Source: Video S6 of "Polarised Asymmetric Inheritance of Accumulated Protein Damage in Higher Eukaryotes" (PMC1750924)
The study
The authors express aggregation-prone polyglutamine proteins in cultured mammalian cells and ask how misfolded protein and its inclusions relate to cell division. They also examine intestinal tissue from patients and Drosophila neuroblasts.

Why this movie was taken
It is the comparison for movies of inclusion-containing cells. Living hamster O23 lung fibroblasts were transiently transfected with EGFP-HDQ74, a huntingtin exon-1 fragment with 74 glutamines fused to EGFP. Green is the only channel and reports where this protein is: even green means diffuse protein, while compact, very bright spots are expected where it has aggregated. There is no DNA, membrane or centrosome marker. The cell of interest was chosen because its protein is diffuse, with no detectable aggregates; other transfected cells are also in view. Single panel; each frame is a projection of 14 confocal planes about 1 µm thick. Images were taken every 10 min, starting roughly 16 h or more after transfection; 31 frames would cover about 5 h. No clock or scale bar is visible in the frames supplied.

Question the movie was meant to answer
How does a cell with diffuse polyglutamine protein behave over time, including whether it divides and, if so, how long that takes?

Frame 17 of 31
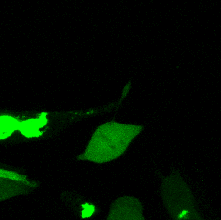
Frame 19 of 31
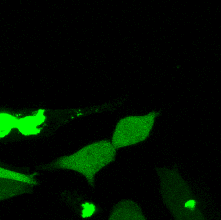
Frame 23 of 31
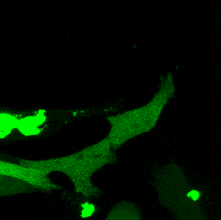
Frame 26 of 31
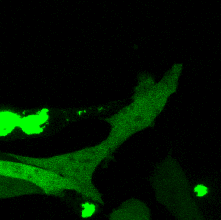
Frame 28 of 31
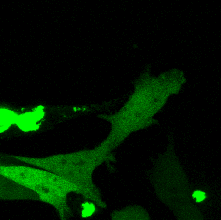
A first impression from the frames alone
Each daughter rebuilds about two of the mother's processes in place; the former front is restored far sooner than the former rear. Seen: at frame 15 the mother has a lateral and a downward lower process and two upper processes. By frames 19-20 the lower daughter again has a lateral and a downward process along nearly the same two paths. The upper daughter advances to the right-hand old tip around frames 23-25 and forms a fork pointing at the left-hand one by frame 30. The lower side was the protruding side before mitosis and the upper side the trailing side. Known: retraction fibres and persistent adhesions can guide respreading. Inference: the daughters may inherit a spatial map and also the mother's front-rear difference, with recently built front adhesions reused in 10-20 min and older rear ones in about 70-120 min. The earlier summary described only the upper daughter.

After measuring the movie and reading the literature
Daughter cells regrow along mother's old arms
After one fibroblast rounded up and divided, three of the mother's four old arm sites were re-occupied by its daughters and a fourth was approached, which fits the known memory left by retraction fibres; the idea that the mother's front is rebuilt before her rear was seen in one division and not in the one other that could test it.

The test that would decide the bold claim, many divisions with the mother's front and rear known, cannot be run here, and the one extra case available came out against it. The front side was restored first in 1 of 2 testable divisions: in S6 but not S2.

What is seen is narrower. A fibroblast that rounds up for mitosis leaves thin fibres and adhesive remnants behind, and daughters usually spread back over them. In this one division, 3 of the mother's 4 arm sites were re-occupied by frame 25. The lower daughter regrew both its arms within about 20 min; its new growth lay 94-100% inside the mother's old outline, with the best fit at zero rotation at three thresholds. The upper daughter's right arm took about 70 min. Its left arm was still 8 px short at frame 30, and until then it was no closer to its old tip than to about half of the comparison positions. By frame 30 the upper daughter was a broad sheet that matched the old outline little better than rotated copies.

Two fixed beads on the old upper arms brightened over about an hour. The daughter grew through the right one, which few positions at that radius would predict. Beads also line the lost fork in S2. They look like retraction-fibre remnants or growing swellings, but no membrane marker proves this, and focus could contribute.

Re-use of old sites recurs in part in S2 and modestly in S7, so 2 of 5 other movies; S1 is ambiguous and two are not testable. S2's front daughter fits best when turned by 15-25 degrees, and S7's daughters by 5-10, so the match is loose. Elongation along the division axis could explain some of it.

The delay between daughters is real in this cell and exceeds the difference in distance, but it is a whole-daughter difference. The recent-front, old-rear explanation fits badly: the lower processes were about 90-140 min old, while the upper-right one protruded just before rounding yet was rebuilt late. In S2 the rear daughter rejoined the old tail as early as the front daughter rejoined its first arm, although that tail never fully detached. Torn fibres, neighbours and chance remain possible causes.

The source paper uses the movie only for division timing. The nearest paper opened, PMC7614879, already describes footprint memory through retraction fibres. What remains new is an individual example with marked arm sites, and an untested idea about order. Verdict: a known behaviour, well illustrated, with an unsupported addition.

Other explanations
1. Inherited front-rear map (about 8%). For: this leading-side daughter spreads first, even per unit distance. Against: the lateral lower process already reached 36 of 43 px in frame 1 and the downward one 23-33 px from frames 4-6, so both were about 90-140 min old, not fresh; the upper-right process protruded from 52 to 81 px at frames 12-14, just before rounding, yet was rebuilt late; in S2 the rear daughter contacts the tail by frames 15-16, when the front daughter rejoins its left process, and before its right fork at frames 17-18. Caveat: that tail never fully detached.
2. Upper fibres torn, lower intact (about 25% as cause of the delay). For: the upper-left fibre visibly retracts in frames 16-18. Against: the lower processes also vanish by frame 17, and no lower fibre is seen at high gain in frames 17-18.
3. Outward elongation without memory (about 20%). It could give the lateral and upper-right arms; it explains the downward arm poorly. Not excluded for S7.
4. Distance alone as cause of delay: rejected, speeds differ.
5. Attraction to the left neighbour or to debris at (88,200): not excluded for the lower daughter.
6. Drift or threshold artefact: rejected.

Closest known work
Nearest opened: PMC7614879 (Ganguli 2023; passages). It states that daughters respread along retraction fibres to re-occupy the mother's footprint, and measures this in MCF10A cells; Ras severs fibres and daughters leave the footprint. Same: footprint memory. Left as new here: individual arm sites in a hamster fibroblast with beads marking them, n=1; and an unconfirmed front-first order.
PMC9950420 (opened, passages): swellings on retraction fibres grow into migrasomes. Resembles the brightening beads; it concerns NRK cells, and the passages returned do not discuss mitotic daughters.
PMC7521479 (opened, passages): cites retraction fibres as a possible memory for the spindle but finds it is not required; nothing on respreading order in the passages read.
PMC10397319: abstract only. Mali 2010, Dix 2018 and Cramer & Mitchison 1993: seen as references only, not read.

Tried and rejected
Drift and threshold dependence: do not explain the overlap. Distance alone: does not explain the delay. Visible lower fibres at frames 17-18: none. Left-bead targeting: not better than chance until frame 30, and weak then. Front-first order in S2: not found; neck positions there were set by eye. A first S7 test in a check failed (empty mother mask) and was repeated with a valid mask in a check. S1: bright neighbour spoils segmentation, qualitative only. Rotated copies are not independent samples, so ranks are descriptive and not p-values. Literature searches on front-versus-rear order found nothing specific; a title search for Mali 2010 was refused for lack of remaining searches.

